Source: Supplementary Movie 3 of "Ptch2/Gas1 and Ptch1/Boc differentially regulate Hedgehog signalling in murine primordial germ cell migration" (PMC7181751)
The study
The authors ask what Hedgehog signalling, its receptors and co-receptors do in mouse primordial germ cells (PGCs), the precursors of eggs and sperm, around the stage when they travel from the hindgut towards the genital ridges.

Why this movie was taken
It is one of four slice-culture movies (solvent DMF, Hedgehog agonist purmorphamine, antagonist cyclopamine, and tomatidine, a cyclopamine-like compound without inhibitory activity). This one is the cyclopamine slice (40 µM): a living transverse slice of an E10.5 Stella-GFP embryo on a culture insert. Green is GFP in PGCs; grey is the transmitted-light view of the tissue. Single panel, confocal time-lapse, z-stack images combined into a movie. Methods give one frame per 15 min for at least 10–15 h; the file has 40 frames. No clock, scale bar or anatomical labels are printed. Framing or magnification appears to differ between first and last frames, so apparent size and position need caution.

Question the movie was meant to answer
How do PGCs move, in speed, distance and direction, within a slice exposed to cyclopamine?

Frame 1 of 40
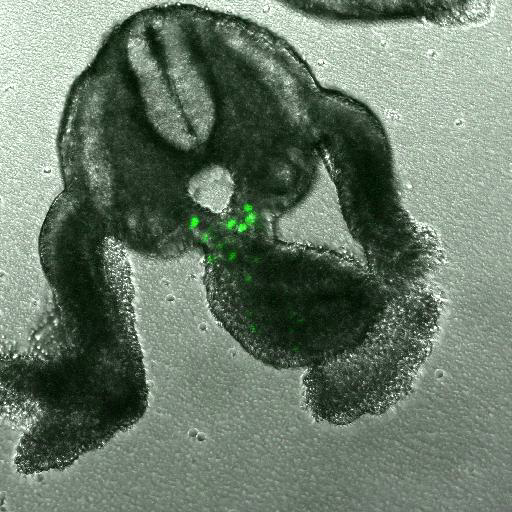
Primordial germ cells (PGCs) in this transverse E10.5 trunk slice are partway through leaving the gut for the future gonads. The neural tube, with its slit-like lumen, marks dorsal; the open vessel beneath it is most likely the dorsal aorta. Urogenital ridges bulge into the body cavity on either side, the right-hand one containing a round profile that is probably a mesonephric tubule or duct. Below the aorta, the dorsal mesentery suspends the gut-containing tissue, flanked by the body walls.

Known from other work, PGCs exit the hindgut epithelium, crawl dorsally through the mesentery, then diverge to the two genital ridges, guided and kept alive by somatic signals such as KIT ligand and CXCL12. Cyclopamine inhibits Smoothened, so the slice tests whether PGC motility or direction depends on Hedgehog signalling, in the germ cells or in the tissue around them.

Stella-GFP shows the brightest PGCs already at the mesentery root, several clustered just under the aorta towards one ridge and one towards the other. Fainter cells trail down the mesentery, with a few in the gut mass; they may lie deeper or express less GFP. The population is therefore spread along the route, but a single frame cannot show movement or any drug effect.

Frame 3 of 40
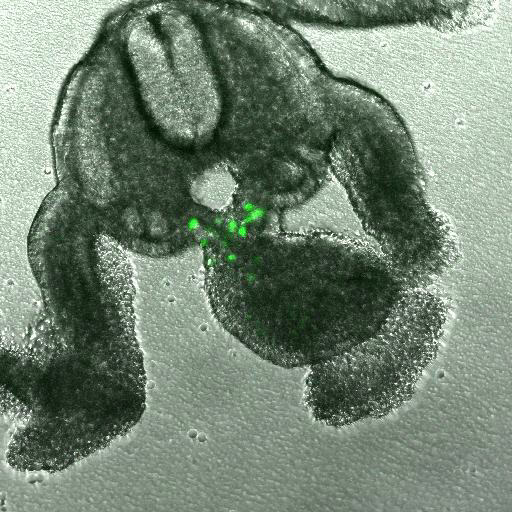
The slice is settling and flattening onto its support over these two intervals, about 30 min at the stated rate. Both body walls splay outward while debris on the insert stays put, so the tissue itself is deforming, probably as cut tissue relaxes and spreads rather than through growth. The neural tube broadens and the ventral part of its lumen is no longer visible; round profiles, probably mesonephric tubules, become clearer in both ridges.

The PGCs mostly keep their arrangement under the aorta. Within the group nearest the right-hand ridge, however, one GFP-positive profile has stretched obliquely toward that ridge. This could be a PGC polarising to crawl, though two overlapping cells would look similar. The remaining shifts are about a cell diameter or less, and tissue spreading could account for much of them, so they cannot yet be read as migration speed or a cyclopamine effect. The faint signals in the gut mass have nearly vanished, perhaps because those cells shifted in depth; death is not shown.

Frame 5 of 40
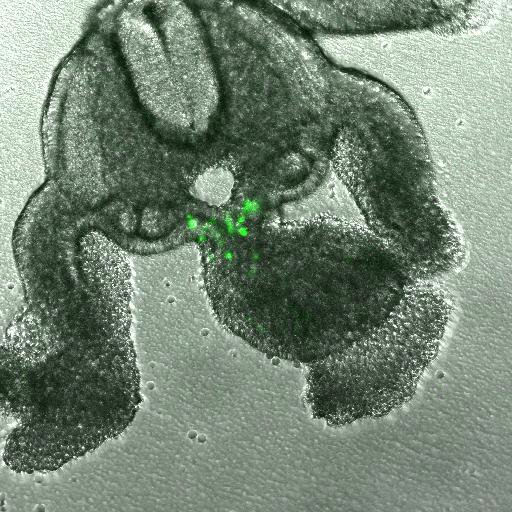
The PGCs are changing shape and swapping neighbours locally, but over about 30 min none clearly advances into a ridge. The oblique profile beside the right-hand ridge separates into a dorsal and a ventral body by frame 4. It was therefore more likely two overlapping cells than one polarised PGC, although a division cannot be excluded. The dorsal body then closes up with its neighbour into a compact clump beside the aorta, while the ridge's tubule shifts slightly away. Another PGC under the aorta now looks elongated dorsoventrally, possibly by crawling or by overlap with a neighbour.

The tissue carrying these cells is still remodelling. The body walls spread further, the aortic lumen narrows, and the gut mass rises toward the right-hand ridge, narrowing the body cavity there. Spreading and relaxation of the cut tissue probably drive this. PGC movement therefore has to be judged against the aorta and ridges, and these small rearrangements neither show nor rule out a cyclopamine effect.

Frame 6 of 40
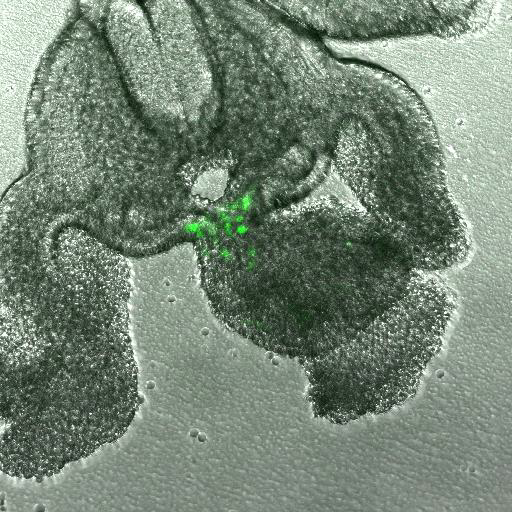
The slice flattens sharply in this single interval, and the tissue carries its PGCs along. The left flank and body wall bulge outward while debris on the insert barely moves. The aortic lumen shrinks as a granular rim of tissue, probably sagging vessel wall or neighbouring mesenchyme, covers its edge. The somatic tissue looks paler, as expected if the slice is thinning. The tubule outlines in the left ridge blur much more than the one in the right ridge, which stays legible, so an uneven change in focus or thickness probably contributes. Loss of the tubules themselves is not shown.

The PGCs still occupy the mesentery root. The bright cell at the left ridge, beside the body-cavity lining, shifts only a fraction of a cell diameter. It lies farther from the aortic lumen mainly because the lumen's edge has retreated, and it forms a sideways-stretched profile with a neighbour. The clump beside the aorta draws out dorsally. Either shape could reflect crawling, but compression of the root or overlapping cells could produce both. A small GFP spot appears in the gut mass, probably brought into view by thinning. Directed entry into a ridge is still not evident.

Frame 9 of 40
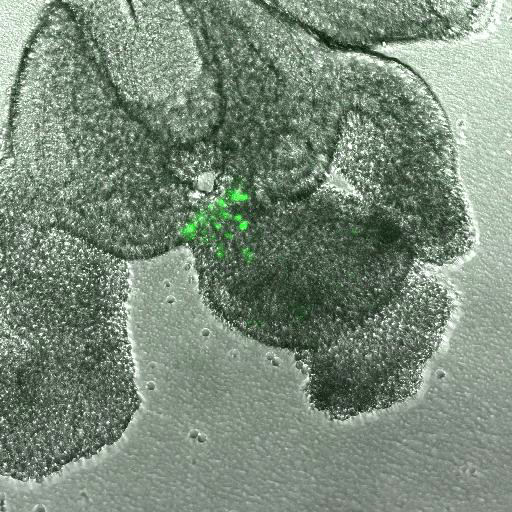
The slice keeps thinning and spreading over these three intervals, about 45 min, and its internal spaces are closing. The aortic lumen shrinks in every frame to a small remnant, the right-hand body-cavity gap narrows, and the left recess between ridge and body wall loses its sharp lining. Relaxation and sagging of cut tissue probably explain this better than growth or vessel contraction. The tubule profiles sharpen in frame 8 and blur again in frame 9, so the earlier blurring was partly focus.

The PGCs remain at the mesentery root. The bright cell by the left ridge shifts only as far as the nearby corner of the body-cavity lining, so the tissue probably carried it. The clump beside the aorta changes from dorsoventrally drawn out to broad sideways, suggesting local shape change or reshuffling without net advance. More GFP-positive profiles now separate between these two groups, probably revealed by thinning rather than produced by division. Without a solvent control here, this limited progress cannot be attributed to cyclopamine.

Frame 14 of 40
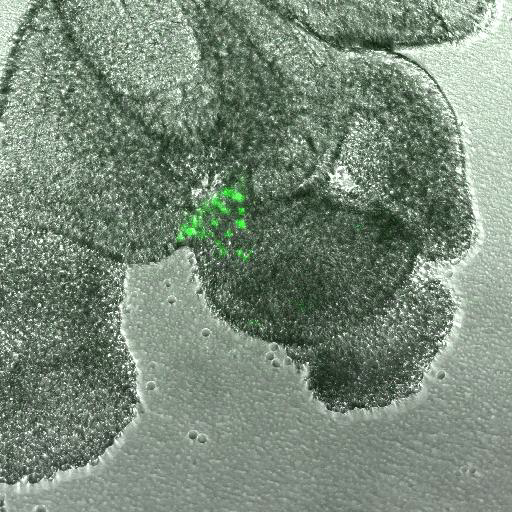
The PGCs hold their places in the mesentery root over about 75 min, while the tissue around them keeps settling. The bright cell at the left ridge stays at the corner of the body-cavity lining, and from frame 10 a fainter profile shows between it and the lining, then on its ridge side. The clump remains beside the closing aorta, and the ventral cells in the mesentery shift by less than about a cell diameter. Between the two ends, more Stella-GFP profiles brighten and merge into a nearly continuous oblique band by about frames 10–12. Thinning that brings deeper cells into view probably explains this better than new arrivals or division, though local crowding could contribute. None has clearly entered a ridge.

The aortic lumen is a small remnant at frame 12 and little more than a speck by frame 14, replaced by granular, refractile material, and similar material fills the right-hand body-cavity gap. The ventral outline of the neural tube frays, consistent with sagging or a focus change. Body-wall margins grow fringed, probably as edge cells extend onto the membrane. Low PGC displacement fits weak motility or a pause, but cannot yet be assigned to cyclopamine.

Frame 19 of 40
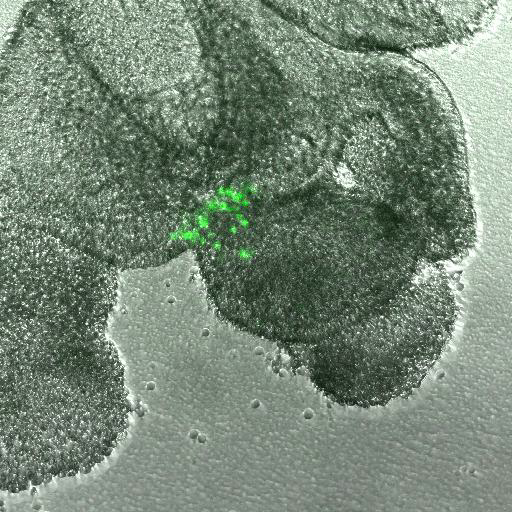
The PGC at the left ridge now makes the first shift that tissue drift does not easily explain. Over about 75 min the leading Stella-GFP profile moves a little over half a cell diameter toward that ridge, mostly after frame 17, and it lines up sideways with the cell behind it. The nearby corner of the body-cavity lining shifts slightly the other way, so the displacement relative to the tissue approaches one cell diameter. Slow crawling into the ridge's medial edge is plausible, although shear between layers or a deeper cell coming into view could look similar. At the dorsal end, a faint profile lies slightly nearer the right-hand ridge, but the ventral mesentery cell barely moves. Most PGCs therefore stay in the band, changing shape and spacing with little net advance.

The somatic tissue is still remodelling: granular tissue covers the former aortic site, the left body wall draws back from the body cavity, and the right one rounds up. Round bodies collect along the gut margin, perhaps shed or blood cells. At most, weak motility persists in cyclopamine; whether the drug reduces it needs the control slices.

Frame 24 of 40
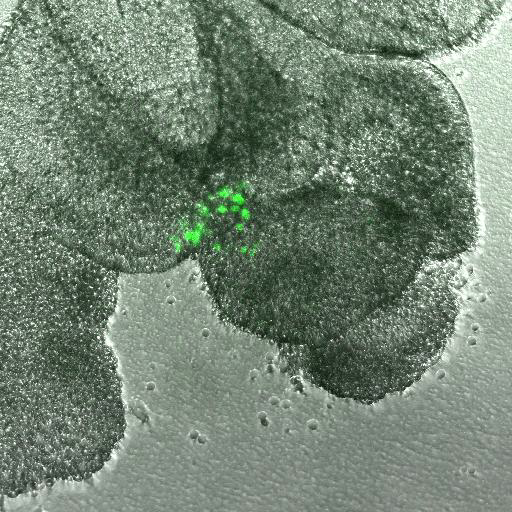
The PGCs still move mainly by local rearrangement, and the leading profile at the left ridge does not continue its earlier advance. It separates at frame 23 into a fainter body that stays lateral and a brighter one about a cell diameter further ventral, by division or because overlapping cells part. Over the whole 75 min the ventral body lies only slightly closer to the body-cavity lining than the original profile did, because the lining descends by nearly the same distance. Tissue drift therefore accounts for most of the net step, which weakens the reading of sustained crawling into the ridge. Behind it, neighbours gather into a compact bright clump, while the band toward the former aortic site resolves into more separate, rounder profiles. The ventral mesentery signal again shows two adjacent bodies; it was already two-lobed around frames 11–16, so overlap is likelier than a new division. No PGC clearly enters the right-hand ridge.

In that ridge, the tubule outline gradually gives way to granular, refractile tissue and the body-cavity gap nearly closes, probably through continued sagging, perhaps with some cell deterioration. Round bodies beside the gut disperse and others appear near the right body wall, consistent with loose or shed cells. Declining slice condition could therefore limit migration, independently of cyclopamine.

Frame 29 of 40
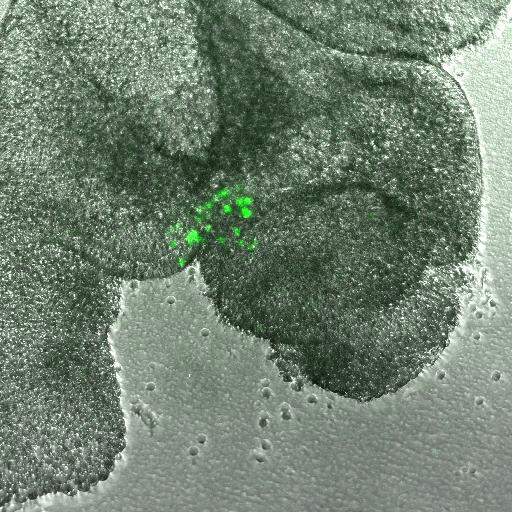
The left-hand PGC group is loosening, with some cells now moving relative to the tissue. The leading Stella-GFP profile shifts ventrally over about 75 min, more than the nearby body-cavity corner does, and ends about a cell diameter closer to the lining. Fainter profiles spread sideways into the ridge's medial edge, while the bright clump behind stays almost still. Slow, independent crawling fits this divergence better than shared drift, although shear or deeper cells coming into view remain possible. Near the former aortic site, the brightest profiles draw together with only slight displacement toward the right-hand ridge. The ventral mesentery cells shift slightly dorsally, and none clearly enters that ridge.

In the right-hand ridge, the refractile cluster disperses and a continuous arc reappears between ridge and gut. Curved tubule-like outlines return briefly, so their earlier blurring was probably partly a depth or focus effect and is weaker evidence of deterioration. Some motility therefore probably persists in cyclopamine, but any reduction needs the controls.

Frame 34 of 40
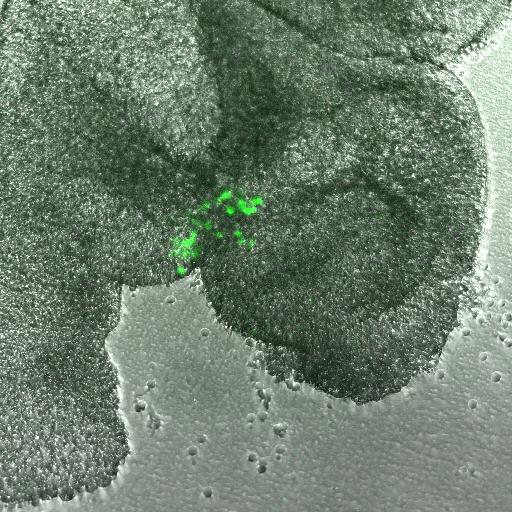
A few PGCs now shift beyond local tissue drift, but each by only about a cell diameter. Beside the former aortic site, a Stella-GFP profile separates from the bright pair and extends toward the right-hand ridge, mostly after frame 31, while the ventral mesentery cells stay almost still. The tissue also spreads outward on that side, so slow crawling, stretching or separation of overlapping cells could contribute; entry into the ridge is still not shown.

At the left ridge, the bright clump moves ventrally and toward the ridge and merges with the fainter lateral profiles, while the leading cell only keeps pace with the body-cavity corner. The sideways spreading reported at frame 29 is therefore better read as transient rearrangement than sustained invasion.

The groove between left ridge and body wall fades, and the right-hand arc persists but broadens, as spaces continue to close. Some motility probably remains in cyclopamine, with little net progress; the drug's contribution needs the controls.

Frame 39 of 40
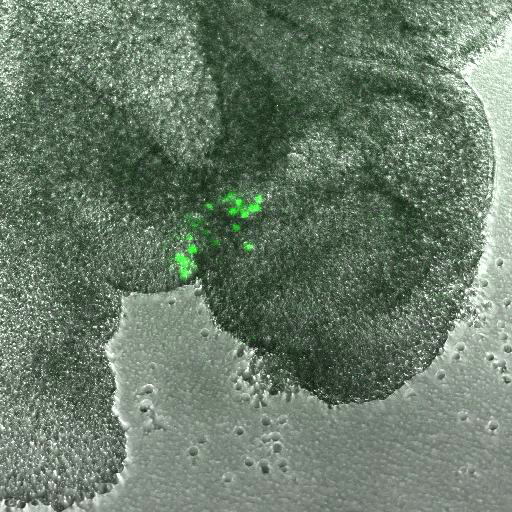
The PGCs near the left ridge close ranks rather than advance together. Over about 75 min the group as a whole shifts ventrally by roughly a cell diameter, but the body-cavity lining descends by nearly as much, so tissue drift accounts for most of that step. The clump narrows sideways and closes up with the leading cell by frame 37. The leading cell itself barely moves and falls slightly behind the descending lining, while two cells remain dorsal to the clump. Weak crawling, adhesion between PGCs or compression of the tissue could all bring them together.

Beside the former aortic site, PGCs crowd into a tighter group whose edge toward the right-hand ridge stays put, so the extension reported at frame 34 does not develop into sustained migration. In the mesentery, the two ventral Stella-GFP bodies draw together and form a single profile by frame 38, through contact or overlap in depth. Profiles midway along the band dim. A depth change could do this, but so could cell loss: in similar slices, ectopic PGCs in the mesentery and hindgut tend to disintegrate during filming [PMC10387110].

The right-hand arc fades and the flank spreads outward as the slice keeps flattening. After about 9.5 h at the stated rate, most PGCs remain near the mesentery root, with local motility but no clear colonisation of the right-hand ridge. Only the control slices can show whether cyclopamine causes this.

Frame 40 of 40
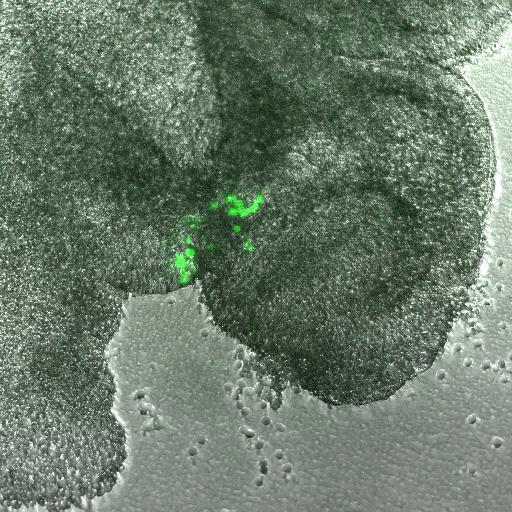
The PGCs end the movie still mostly in the mesentery root, with only local rearrangement over this last 15 min interval. Near the former aortic site, neighbouring Stella-GFP profiles join into an almost continuous curved group, but its edge toward the right-hand ridge barely advances. Closer contact, shape change or overlap in depth could all produce this. The left group keeps its arrangement. Its leading cell moves about half a cell diameter ventrally, more than the lining does, and so regains most of the distance by which it had fallen behind; a short crawl or local tissue shear would both fit. The ventral mesentery cell stays in place but looks dimmer and more diffuse, from a depth change or the start of cell loss; one frame cannot decide.

Round bodies loosen from the gut margin and scatter over the insert faster than any PGC moves. They lack GFP and are probably shed somatic or blood cells, so they do not report PGC motility. Over roughly 9.75 h, this slice shows limited local PGC movement without sustained colonisation of the right-hand ridge, but one flattening slice cannot separate a cyclopamine effect from culture conditions.

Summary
Mouse PGCs normally crawl from the hindgut through the dorsal mesentery and diverge to the two genital ridges, guided and supported by somatic signals such as KIT ligand and CXCL12. Cyclopamine blocks Smoothened, so it could act on the germ cells or on the tissue guiding them.

Here the Stella-GFP cells start mostly at the mesentery root under the aorta, with fainter ones trailing toward the gut. The slice flattens sharply by 1.25 h (frame 6), and the aortic lumen is almost closed by about 3.25 h (frame 14). More PGCs come into view as an oblique band, clear by about 2.5 h (frames 10–12), probably because thinning exposes deeper cells. Between 4.5 and 7 h, PGCs near the left ridge rearrange and shift by about a cell diameter relative to the tissue. By 9.75 h (frame 40) the band has largely resolved into two clusters, one at the left ridge's medial base and one beside the former aortic site, with few cells between them. Sustained entry into either ridge is not evident.

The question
The movie answers this partly. Around frames 19, 29 and 34, PGCs change neighbours and make steps of about one cell diameter or less relative to the tissue, so some motility probably persists in cyclopamine. Net distance is small and direction is inconsistent. Most of the left group's ventral displacement between frames 6 and 40 matches the descending body-cavity lining. Stationary debris shows that the tissue spreads within a fixed view, but without a scale bar, depth information or individual tracks I cannot give a reliable speed.

In the companion DMF slice, PGCs form chains under both ridges and reach the right-hand ridge's lining, whereas here the right-hand group stops short. That fits reduced migration. However, the PGC population lengthens about 2.3-fold in DMF, 1.9-fold here and 1.6-fold with inactive tomatidine. These figures include tissue spreading, and with one slice each they do not isolate a drug effect.

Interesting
First, the PGC band separates into two compact clusters (frames 29–40). Left and right groups also form in the DMF and tomatidine slices, so this does not require cyclopamine. In other slices, PGCs normally slow and coalesce at about E11 [PMC3188585], so the clustering could be the normal end of migration, helped by stretching of the mesentery root. I have moderate confidence that it is not drug-specific. Tracking PGCs in 3D against labelled somatic nuclei, with added KIT ligand or E-cadherin blockade, would test the cause.

Second, the somatic tissue spreads and closes its cavities faster than PGCs advance (frames 1–19). The control slices also flatten and lose their aortic lumen, so culture rather than cyclopamine is the likely cause. Flattening could carry germ cells passively and distort their guidance cues. I am confident about the spreading but not about its effect on guidance. Comparing drift-corrected tracks in slices held in soft matrix, and imaging CXCL12 and KIT ligand, would help.

Third, GFP-negative round bodies accumulate and disperse around the gut margin and right flank (frames 19–40). Similar bodies gather along the gut in the DMF slice and at the tissue edge in the tomatidine slice, so shedding in culture is likelier than toxicity specific to cyclopamine. I am confident they accumulate but unsure what they are. Staining for CD45, TER119 and cleaved caspase-3 across all four treatments would identify them.

